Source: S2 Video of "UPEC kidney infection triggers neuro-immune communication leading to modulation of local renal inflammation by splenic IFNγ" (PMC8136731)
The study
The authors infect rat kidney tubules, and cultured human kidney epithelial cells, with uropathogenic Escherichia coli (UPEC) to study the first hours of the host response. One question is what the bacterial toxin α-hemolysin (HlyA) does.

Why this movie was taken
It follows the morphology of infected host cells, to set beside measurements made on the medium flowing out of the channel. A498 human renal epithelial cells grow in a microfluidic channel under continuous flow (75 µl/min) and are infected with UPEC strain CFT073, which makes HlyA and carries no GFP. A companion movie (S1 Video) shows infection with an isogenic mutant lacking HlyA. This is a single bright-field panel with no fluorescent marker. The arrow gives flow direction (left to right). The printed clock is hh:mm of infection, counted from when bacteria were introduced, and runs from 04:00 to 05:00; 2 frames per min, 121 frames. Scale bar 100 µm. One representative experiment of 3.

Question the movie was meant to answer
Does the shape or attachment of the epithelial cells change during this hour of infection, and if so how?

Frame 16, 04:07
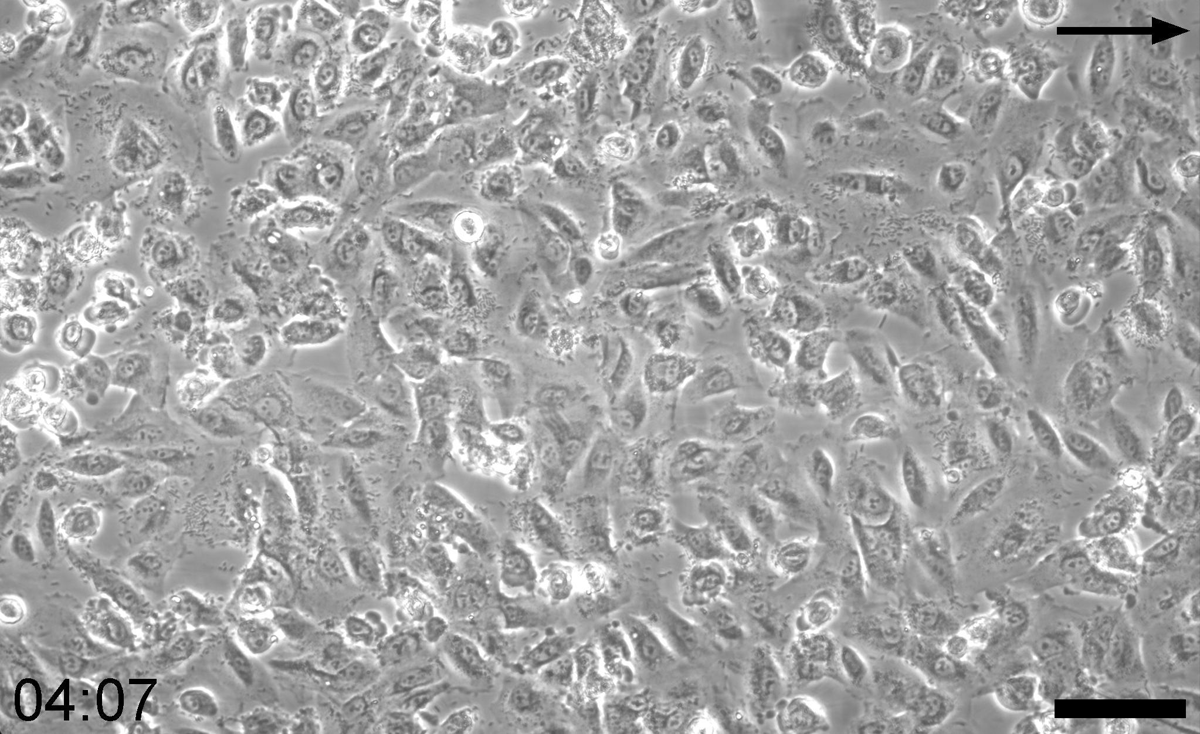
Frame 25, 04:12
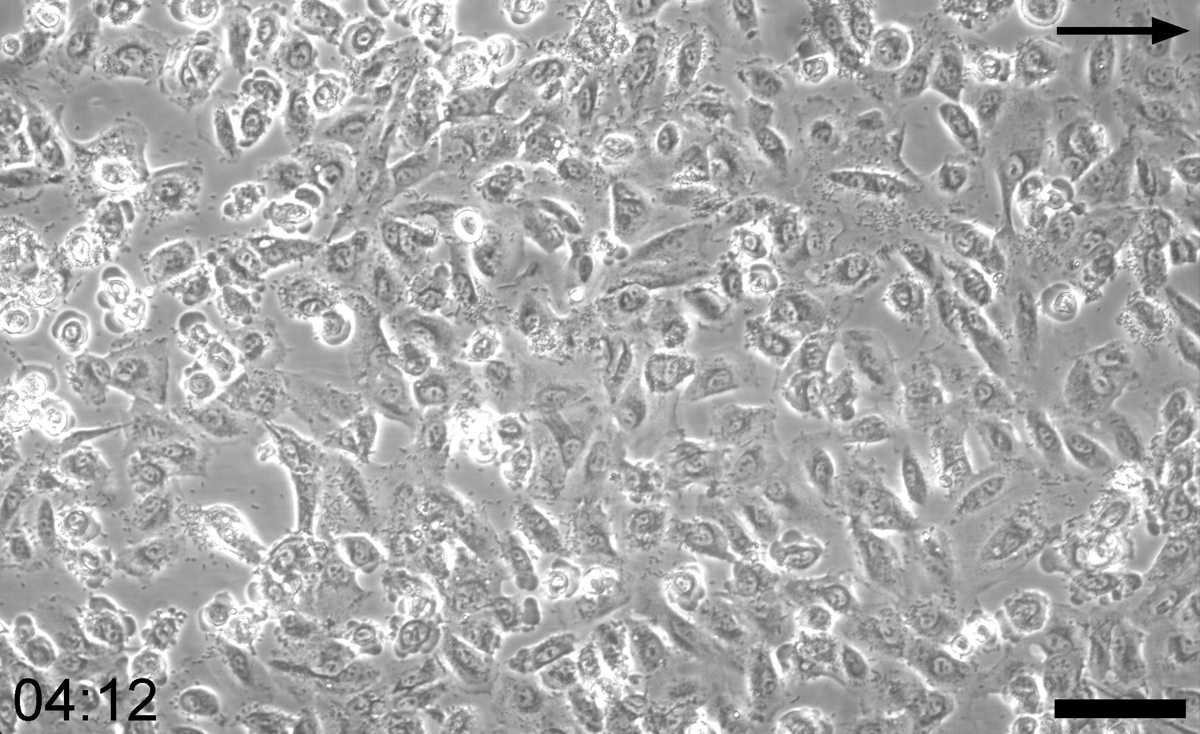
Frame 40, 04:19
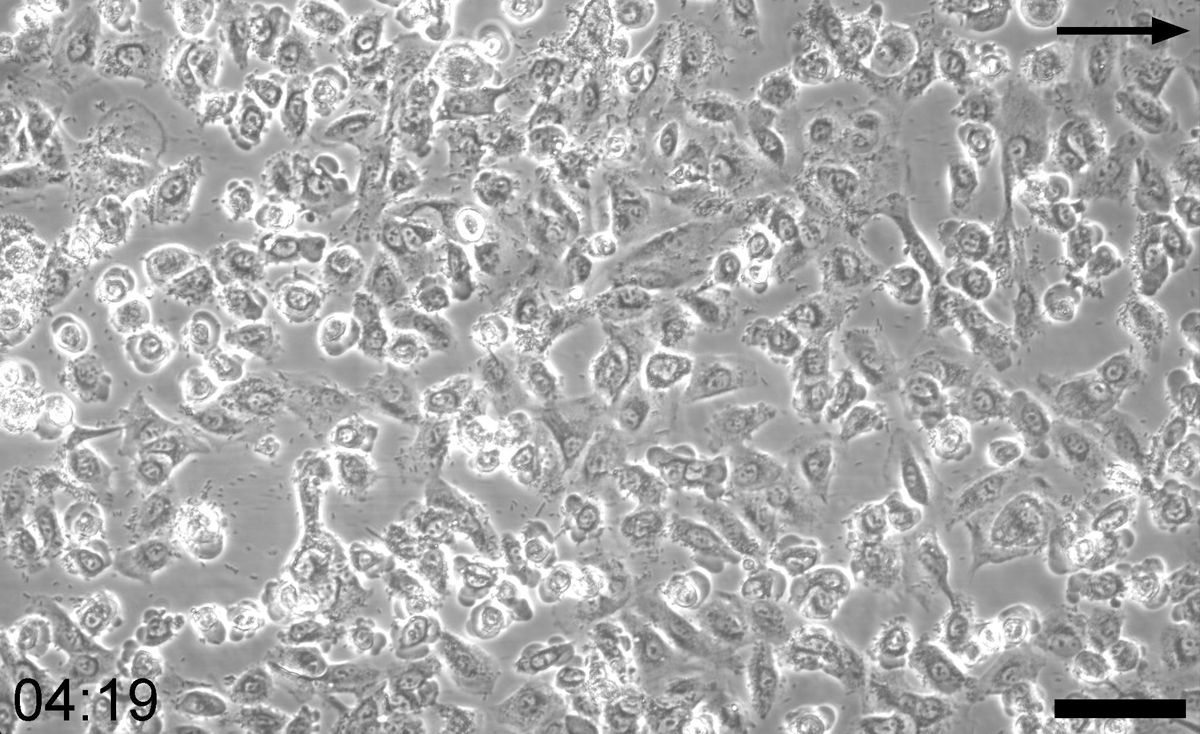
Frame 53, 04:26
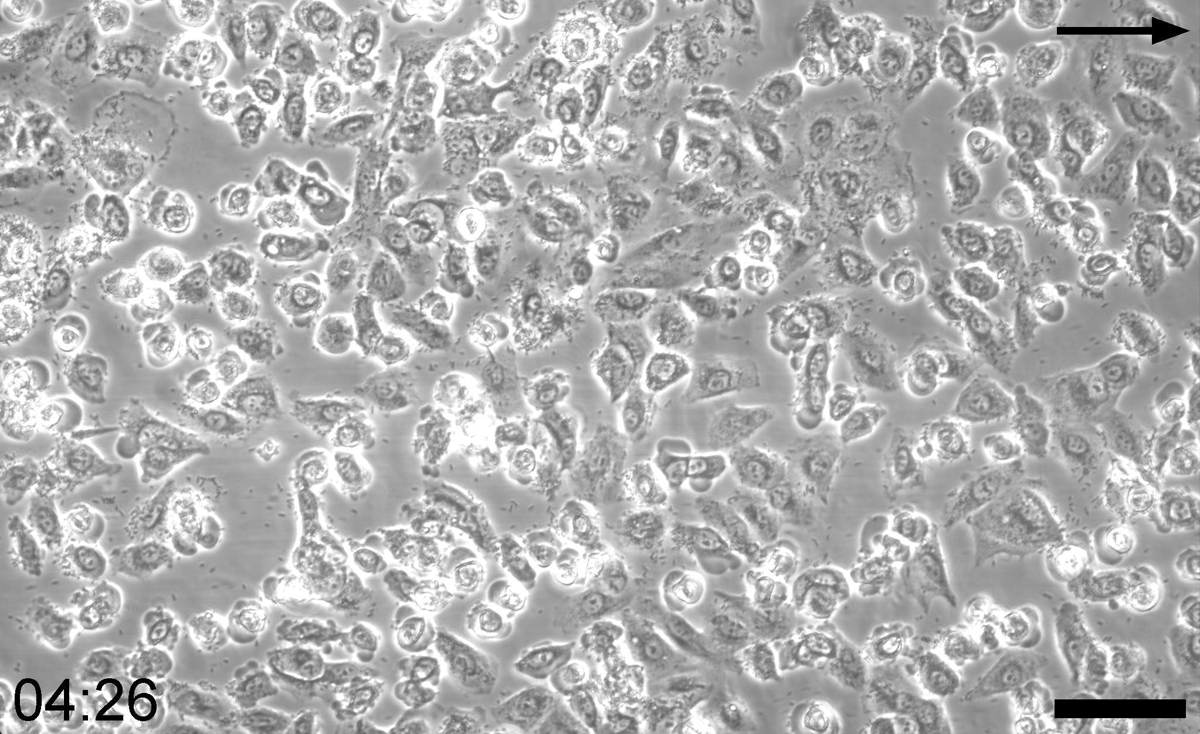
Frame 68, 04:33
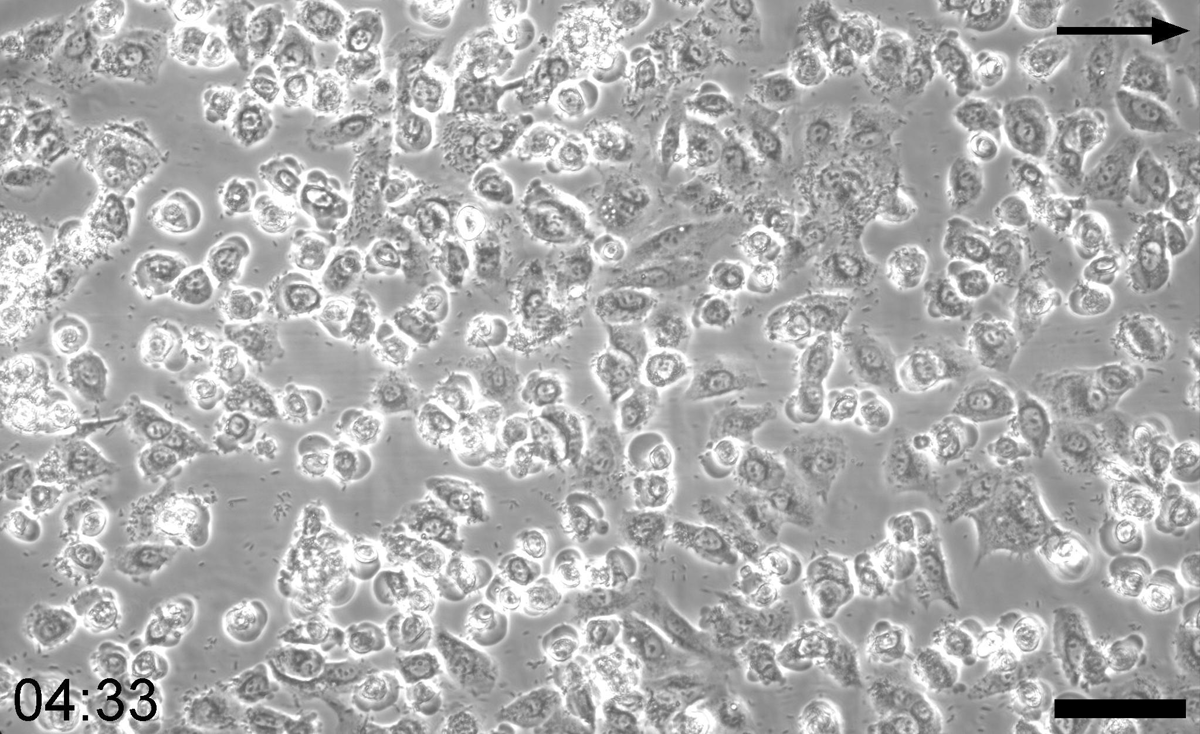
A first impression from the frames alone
Rounding advances from upstream to downstream, the opposite of what toxin carried by the flow would predict. Seen: upstream and lower-upstream cells contract and bleb by about 04:05-04:12, while the downstream middle is still largely a spread sheet. That part opens mainly after 04:15-04:19. Known: a product secreted into laminar flow is carried downstream, so soluble toxin should be highest there. Inference: either local or contact-delivered toxin dominates (the upstream edge carries the densest bacterial mat), or injury passes from cell to cell. The field is under 1 mm of the channel, so uneven seeding could also explain it.

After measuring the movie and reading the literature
Infected kidney cells round without following the flow
In one movie, kidney cells infected with toxin-making E. coli pulled in or rounded up in patches (43 of 48 sampled spots within 5 to 20 minutes), with no reliable order from the upstream to the downstream side.

Kidney epithelial cells infected with hemolysin-making E. coli change shape during this hour: a mostly spread sheet at 04:00, with many cells contracted, blebbing and separated by gaps by about 04:13-04:16. The claim was that rounding advances from upstream to downstream. It needs replicates, other channel positions, reversed flow and sterile supernatant; none can be run here, and the one companion movie lasts about 6.6 s. What can be tested is order within this one field.

The upstream side is brighter and has more bright cells from the first frame, so it looks rounder at all times. With position hidden, 43 of 48 random crops first retracted at 5-20 min, 3 at 25-30 and 2 not at all. Timing did not correlate with distance along the flow (rho 0.03), and the claimed early and late regions both had a median of 12.5 min. Automatic windows on 99 spread-cell candidates agree (rho 0.01, -0.07, -0.06).

Several results go the other way. Over the first three quarters of the field, masked scores rise with distance (n 36, rho 0.32, p 0.057). Square tiles show a weak upstream lead at later stages (rho 0.18-0.19, p 0.04; slope 6.8 min, CI 0.2-14.8), lost under column permutation (p 0.15-0.27) but not when the first two columns are dropped. Local-contrast times in a selected 24 of 60 tiles show a stronger trend. Power is limited: a 5 min lead would be found 55% of the time by masked scoring and 83% by automatic onset; late-stage power is poor. These fit a late middle patch, since the last quarter is as early as the first or earlier. A lead under about 5 min remains possible.

The mechanism is untested. Medium crosses the field in about a second (dimensions), and by my calculation soluble toxin would differ by only a few per cent across a mid-channel field, so order here cannot separate soluble from contact-delivered toxin. Timing was not linked to the bacterial proxy in 99 windows and weakly, at onset only, in tiles. Late neighbour similarity could be mechanical.

The source paper reports rounding with rising hemolysin, and no order along the flow in what I read. Stills of this experiment (S2 Fig) were unavailable. The nearest paper, PMC10117878, tracks rounding onset per cell but not by position in the passages read.

Best account: patchy, non-monotonic rounding mostly within 15 min, about 75% likely.

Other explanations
A. A small real upstream lead (under about 5 min), or a lead confined to the upstream three quarters. For: 36 crops, rho 0.32, p 0.057; tile trends and contrast times; bacterial proxy denser upstream (rho -0.33). Against: the last quarter is early; no trend in 48 crops or 99 windows; timing is not linked to the bacterial proxy in 99 windows (rho -0.13, 0.05, 0.06) and the partial x effect is -0.03 to -0.05. In tiles the proxy link is rho -0.22 (p 0.012) at 0.3 only, and moving bacteria themselves add change. About 0.17.
B. Injury passing from cell to cell. For: neighbour similarity rises at late levels (Moran I 0.06, 0.11, 0.17; p 0.16, 0.05, 0.006). Against: no field-wide front; shared retraction or cell density could give the same. Local coupling is untested. As a field-wide wave about 0.03.
C. Contact-delivered rather than soluble toxin: cannot be told from this movie. The premise of a downstream-first order is weak. In a 17 x 3.8 x 0.4 mm channel, 75 µl/min averages 0.82 mm/s, so flow crosses the field in about 1 s (several seconds near the wall). With evenly spread secretors, wall concentration would differ by only a few per cent across a mid-channel field; more near the inlet. My calculation; field position is not stated.
D. Uneven seeding or cell density: would give the late middle patch; not measured.

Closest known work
Nearest: PMC10117878 (opened), same group, same A498 cells, CFT073 and 75 µl/min; uneven microcolonies by 3-4 h, and Methods track rounding onset of individual host cells for healthy-cell curves. Differs: no rounding time by position along the flow in the passages read. Left as new: only a null result on order along one field. PMC8402498 (opened): HlyA-positive E. coli causes Caco-2 detachment and focal leaks; the passages read describe no flow. PMC9592583 (opened): purified RTX toxin MbxA makes HEp-2 cells bleb within minutes without bacteria; not HlyA, and rounding was hardly seen. PMC8136731 (opened): the source. Searches for toxin, flow and cell-to-cell spread gave no closer case (titles and abstracts only).

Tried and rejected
Fixed-threshold halo and gap area by strip (shading). Local-contrast time, 24 of 60 tiles, positive x trend (selected subset). Fine tiles with bootstrap, column permutation and added delays; bacterial and bright-clump proxies (clump rho 0.01-0.05); Moran's I. Masked crops with and without gap-centred ones; 99 automatic windows with power and partial correlation. Added-delay tests on the masked scores detected 5, 8 and 10 min, not 3, but permuted power shows 5 min is found only 55% of the time.

